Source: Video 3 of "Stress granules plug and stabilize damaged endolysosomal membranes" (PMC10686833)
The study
The authors damage endolysosomes, mainly in human macrophages made from induced pluripotent stem cells, and study how stress granules (cytoplasmic condensates of protein and untranslated mRNA) relate to the damage and its repair. They also use purified components, simulations and Mycobacterium tuberculosis infection.

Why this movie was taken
It is one of five close-ups (Videos 3-7) cropped from the wider live recordings in Videos 1 and 2, to look at the two markers at individual sites. The macrophages were treated with 1 mM LLOMe, a compound that forms a membrane-breaking polymer inside lysosomes. Magenta: G3BP1-GFP, a stress granule protein. Green: GAL-3-RFP (galectin-3), a cytosolic protein that binds lysosomal sugars exposed only when the membrane is damaged. Single panel. The parent videos are maximum projections of z-stacks, 20 s per frame; the crop presumably keeps this, but no clock is printed and the time of the first frame after LLOMe is not given. Scale bar 2 µm. Any arrowheads were added by the authors.

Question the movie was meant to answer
After LLOMe, where and when do the G3BP1 and GAL-3 signals appear or change, and how are they arranged relative to each other?

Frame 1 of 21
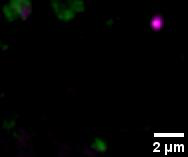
Macrophages digest what they engulf in acidic endolysosomes, whose limiting membrane keeps hydrolases and protons out of the cytosol. LLOMe enters these compartments and is polymerised by cathepsin C into a membrane-breaking product. Galectin-3 is normally spread through the cytosol and gathers on an endolysosome once a breach exposes lumenal glycans, so it marks damage large enough to let protein through. G3BP1 is also dispersed at rest. When translation stalls and mRNA leaves ribosomes, it binds that RNA and condenses into stress granules. The experiment asks whether these condensates form at the damaged membranes or elsewhere in the cytoplasm.

Damage is already under way, because galectin-3 decorates several compartments: two clusters up to about 2 µm across, one curved as if lining a vesicle, and a smaller, roughly 1 µm structure on the opposite side of the field. In the wider recording (Video 2) the clusters became positive within the preceding three minutes, whereas the small structure was already marked when recording began and later faded and returned. G3BP1 has condensed into one compact, rounded focus just under 1 µm wide with no clear galectin-3; it has stood there for nearly 5 min. A weaker G3BP1 patch abuts one galectin-3 cluster. The cytoplasm between them shows neither marker assembled; dispersed protein probably lies below the display threshold. Contact in a projection does not prove contact in depth.

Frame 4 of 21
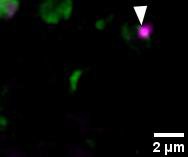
The endolysosome beside the standing G3BP1 condensate now becomes galectin-3-positive; I will call it the first endolysosome. Faint galectin-3 traces an incomplete ring, roughly 2 µm across with a dark lumen, and the condensate sits on its rim, at the site the authors' arrowhead marks. The ring is clear only in this last frame, a minute after the first at 20 s per frame. At this site, then, assembled G3BP1 precedes detectable galectin-3, by more than 5 min if the wider recording is included. One reading is that the granule formed at an early breach too small to expose many glycans, which then widened; another is that the granule was merely next to a vesicle that ruptured later. The long lead leaves the second reading fully open, and the projection cannot separate them.

Damage is not tied to G3BP1 everywhere: a small galectin-3 spot nearby brightens steadily, and a curved, roughly 1.4 µm galectin-3 structure appears within one frame, both without visible G3BP1. The abrupt one either ruptured quickly or moved into view. The condensate and neighbouring clusters shift in broadly the same direction, so most of that movement is probably shared drift.

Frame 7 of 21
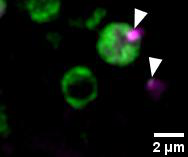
Two endolysosomes become heavily galectin-3-positive over about a minute, and only one of them also takes up G3BP1 signal. The first endolysosome goes from a faint rim to a mottled disc nearly 3 µm across, most of the rise coming in the first two frames. A dim G3BP1 signal fills the same disc and more than doubles over these frames, while the condensate stays compact at the edge. The disc lacked it before galectin-3 arrived, and the equally galectin-3-positive crescent lacks it, so neither fixed autofluorescence nor spillover from galectin-3 explains it well. G3BP1 has probably entered with galectin-3 through the breach or coated the membrane; the projection cannot separate these. If the condensate plugs the breach, it has not prevented protein entry.

The crescent lengthens and closes into a ring without visible G3BP1, which favours damage in place over drift into view. Dense contents may keep its lumen dark.

A weaker G3BP1 focus has also appeared away from both. Its dim surround widens to about 1.4 µm, while galectin-3 is only a speck at its edge, so G3BP1 spreads first here although both markers become detectable together at 20 s resolution.

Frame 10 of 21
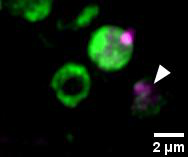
A third endolysosome now appears to be rupturing, at the weaker G3BP1 focus. Over about a minute, galectin-3 extends from a trace at the focus into a faint, mottled patch about 2 µm across. Dim G3BP1 had begun to spread first and now lies under much of the patch, while the bright G3BP1 stays concentrated at one edge. This repeats the first site's arrangement: most of the galectin-3 comes after G3BP1. The lag could also reflect slow galectin-3 accumulation on glycans exposed earlier.

The first endolysosome keeps loading galectin-3, most strongly in a sharply bounded region across the vesicle from its condensate. That region may hold glycan-rich contents or lie near another breach; a superimposed vesicle is also possible. The bright condensate remains compact at the rim and does not disperse as galectin-3 rises, while the dim G3BP1 signal across the rest of the vesicle strengthens a little further. G3BP1 therefore has two states here, a dense rim body and a diffuse pool.

The galectin-3 ring thickens around a still-dark lumen, probably as more lumenal glycans become accessible, and still without visible G3BP1 in either state.

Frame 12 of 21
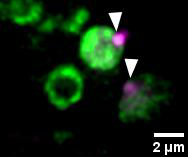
Galectin-3 keeps accumulating at the third site while its bright G3BP1 focus stays confined to one edge and hardly changes in size, so continued galectin-3 loading here does not require a growing granule. In about 40 s the galectin-3 patch extends from just over 2 µm to about 3 µm across, mostly away from the focus. Dim G3BP1 signal spreads into the patch behind galectin-3, over an area that grows by more than half. The patch has a ragged outline, unlike the smooth first endolysosome, so my "third endolysosome" may instead be a cluster of small vesicles or a collapsing, irregular compartment.

The first endolysosome keeps its diameter and its compact rim condensate, with no sign of swelling or collapse, and its diffuse G3BP1 signal keeps rising slowly. Small galectin-3 concentrations emerge inside its outline, one beside the condensate; these are probably glycan-rich contents or internal membranes, or vesicles overlapping in projection.

Smaller compartments nearby also become galectin-3-positive without visible G3BP1, and the ring still lacks it. Damage thus keeps spreading among endolysosomes, only some of which carry a detectable condensate or take up G3BP1.

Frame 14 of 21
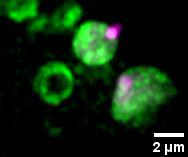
The third site now fills with galectin-3 quickly, mostly in the second half of the interval, so many more of its lumenal glycans have become accessible. It reaches about 4 µm across, and its ragged upper side becomes a smooth dome. This favours one large endolysosome over the small-vesicle cluster I suggested, although the side away from the condensate is still irregular. Bright G3BP1 remains at one edge, lengthening along that margin, and the dim G3BP1 signal nearly triples in area to cover about half of the galectin-3 region. It rises in step with galectin-3 in a place that was blank in both channels earlier, which points to G3BP1 entering or coating the damaged compartment and argues against lumenal autofluorescence.

The first endolysosome stays about 3 µm wide, with its diffuse G3BP1 still rising. Its condensate straddles the rim, with a dimmer extension into the cytosol, and does not disperse. In the ring, galectin-3 extends inward and narrows the dark lumen, again without G3BP1. Faint galectin-3 also reappears beside the first endolysosome, where a similar haze had come and gone before; it could be small damaged compartments or dispersed protein.

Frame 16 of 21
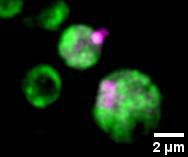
G3BP1 assembly now expands at the third endolysosome while galectin-3 keeps filling it. The G3BP1 signal along its margin strengthens into two linked foci in a band nearly 2 µm long, at the site the authors' arrowhead marks. This supports growth of the condensate along the damaged side, though a second condensate could have formed beside the first. Dim G3BP1 spreads further through the compartment but lags galectin-3, leaving the side farthest from the band almost without it. Galectin-3 advances into that ragged far side, leaving a notch in a nearly round outline 4.5–5 µm across. One large compartment is now the better reading, with contents in the notch still inaccessible or lacking glycans.

The first endolysosome keeps its size and its rim condensate, whose dimmer cytosolic part is now a distinct small lobe. It probably remains structurally supported despite being permeable.

Galectin-3 drops in the last frame in the ring, the first endolysosome and small neighbours together, so a shared imaging change probably contributes, and the ring's apparently wider lumen need not mean that galectin-3 has left it. The faint galectin-3 beside the first endolysosome vanishes within one frame, which weakens my suggestion of damaged compartments there.

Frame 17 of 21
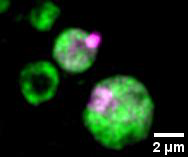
The G3BP1 condensate at the third endolysosome broadens as the galectin-3 gap on the far side almost closes. Within one frame, about 20 s, its two linked foci become one patch roughly 1.6 µm across, wider than the earlier band but no longer. Liquid-like foci may have coalesced while more G3BP1 joined, although a turn of the vesicle could also present the patch more face-on. Dimmer G3BP1 now underlies most of the compartment except the far third, where galectin-3 came last. This is a gradient away from the condensate, as if G3BP1 spreads from that side, but the projection leaves open whether it lies on the membrane or inside. The vesicle stays just under 5 µm wide and becomes nearly round, so galectin-3 has probably reached the remaining glycans rather than the compartment swelling. The condensate's growth has therefore not kept galectin-3 out.

At the first endolysosome, the small cytosolic lobe draws into the rim condensate, leaving one compact body, again suggesting a deformable condensate, and the diffuse G3BP1 inside the vesicle outline strengthens. The ring keeps its dark lumen and still has no visible G3BP1.

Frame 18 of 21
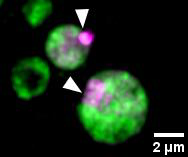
The third endolysosome completes its galectin-3 loading, while the first has passed its peak. The third loses the last trace of its far-side notch and is nearly round, still just under 5 µm across, as expected if galectin-3 is filling the remaining contents without swelling. The first and the ring dim by about a tenth or more, continuing a decline that began a few frames ago; because they fade together, focus or bleaching may contribute as well as loss of bound galectin-3.

The third site's G3BP1 patch hardly grows and keeps its place along the margin, so the rapid broadening of the previous interval has not continued. At the first endolysosome, the condensate becomes a nearly circular body about 1 µm wide, fitting a liquid-like droplet rounding after its lobe joined. The authors' arrowheads mark both sites.

Both condensates keep their positions on the rims while everything visible moves about 0.5 µm together, so this motion alone cannot prove attachment. Diffuse G3BP1 persists inside both outlines, holding steady in each while galectin-3 falls in the first, so the two signals are not simply coupled. The ring remains open, without G3BP1.

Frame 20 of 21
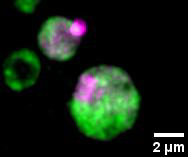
Both G3BP1 condensates persist over these two frames while galectin-3 falls on the earlier-damaged endolysosomes. The third endolysosome stays close to 5 µm across, and its G3BP1 patch keeps its length and position while its core intensifies slightly. Assembly there has therefore slowed rather than reversed. A small galectin-3-positive corner persists where the patch ends, perhaps because the condensate deforms the membrane along its contact.

At the first endolysosome, the condensate enlarges slightly, to just over 1 µm. Its inner part overlaps the galectin-3-positive vesicle and its outer part faces the cytosol, as expected for a droplet partly wetting the membrane. Galectin-3 fades across the whole vesicle by about a fifth, while its diffuse G3BP1 hardly changes. The ring fades similarly, so the loss is not peculiar to the condensate-bearing vesicle; bleaching, a focus change or release of galectin-3 could each contribute. The brightness of the third does not exclude bleaching, since it loaded latest and may still be gaining galectin-3. None of this shows membrane repair, since bound galectin-3 can outlast a breach and a shared dimming says nothing about one.

The ring remains open, without a G3BP1 focus, and all the compartments drift together.

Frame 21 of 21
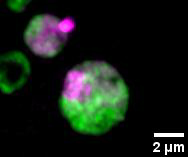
G3BP1 assembly resumes modestly at the third endolysosome, so "slowed" in my last note did not mean finished. Its patch brightens and fills out toward the rim, and a weak inner spot becomes a distinct small focus beside it. G3BP1 may be condensing over more of the membrane or reaching the interior, though a slight turn of the vesicle could also reveal it. The vesicle keeps its size, and the corner beside the patch smooths out, which weakens my idea that the condensate was deforming the membrane there.

The first endolysosome's galectin-3 dims further while its average diffuse G3BP1 holds steady, so G3BP1 looks more prominent mainly because galectin-3 falls; only a small central region brightens. Its condensate stays on the rim. The vesicle and condensate move nearly 1 µm together. The ring moves in a somewhat different direction, so the motion is not wholly shared drift and attachment becomes more plausible.

Across the movie, both lasting condensates precede most galectin-3 loading and stay localized, while dimmer G3BP1 fills much of the vesicle each sits on; the ring never acquires either. These frames do not show whether the condensates stabilise damage.

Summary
LLOMe breaches endolysosomes, cytosolic galectin-3 binds the exposed lumenal glycans, and G3BP1 both condenses at one edge of some damaged compartments and spreads dimly through them. Times are from the first frame, at 20 s per frame as in the wider recording. At 0 s some compartments already carry galectin-3, and one G3BP1 condensate stands without it, as it had for nearly 5 min. By 60 s a faint galectin-3 ring appears beside that condensate; by 120 s it is a nearly 3 µm disc also filled with dim G3BP1. A second G3BP1 focus appears by 100–120 s with a trace of galectin-3, which grows into a 2 µm patch by 180 s and a 4 µm mass by 260 s. It is nearly round and almost 5 µm across by 340 s. Bright G3BP1 there broadens along one margin from about 260–300 s and is still strengthening at 400 s. The first condensate stays compact, about 1 µm wide. A neighbouring galectin-3 ring never shows G3BP1. Condensates thus mark local sites, and neither kept galectin-3 out.

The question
The movie answers this partly. At two endolysosomes G3BP1 appears before most galectin-3: clearly first at one (frames 1–4), then with only a trace of galectin-3 that expands later (frames 6–14). Bright G3BP1 remains polarised at one edge, as a droplet on the first rim and a broader patch on the third, while galectin-3 fills each compartment and dimmer G3BP1 fills the first and most of the third (frames 5–21). Damage also occurs without visible G3BP1, as in the ring (frames 4–21). Time since LLOMe is unknown, some damage predates the first frame, and slow galectin-3 accumulation could hide earlier breaches. Projection leaves membrane contact unproven, and the frames do not show whether condensates plug or stabilise breaches. Other work reports stress granules at a distance from LLOMe-damaged lysosomes as well (PMC11649789), so contact should not be assumed.

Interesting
First, dim G3BP1 enters or coats both condensate-bearing endolysosomes but not the ring, which also keeps a dark lumen. It was absent before galectin-3 arrived, so autofluorescence is unlikely. Video 8, a single optical section, likewise shows a G3BP1-dark vesicle become G3BP1-positive across its interior. Breach size or lumenal contents may differ, but that cause is a guess from one ring. Dextrans of graded size and a lumenal cargo dye, imaged in three dimensions, would test it.

Second, the first condensate rounds up after a lobe joins it, while the third's foci merge into a patch along the margin. Condensates may be liquid-like and wet membranes to different extents. Confidence is moderate, since rotation could mimic spreading. Photobleaching recovery and contact angles measured in three dimensions would test it.

Third, the first endolysosome loses about half its galectin-3 signal from 280 s while its diffuse G3BP1 rises slightly and then holds. The ring and small neighbours fade too, so bleaching or focus probably contributes, and repair cannot be inferred. A reference label and recordings at lower light dose would separate these.

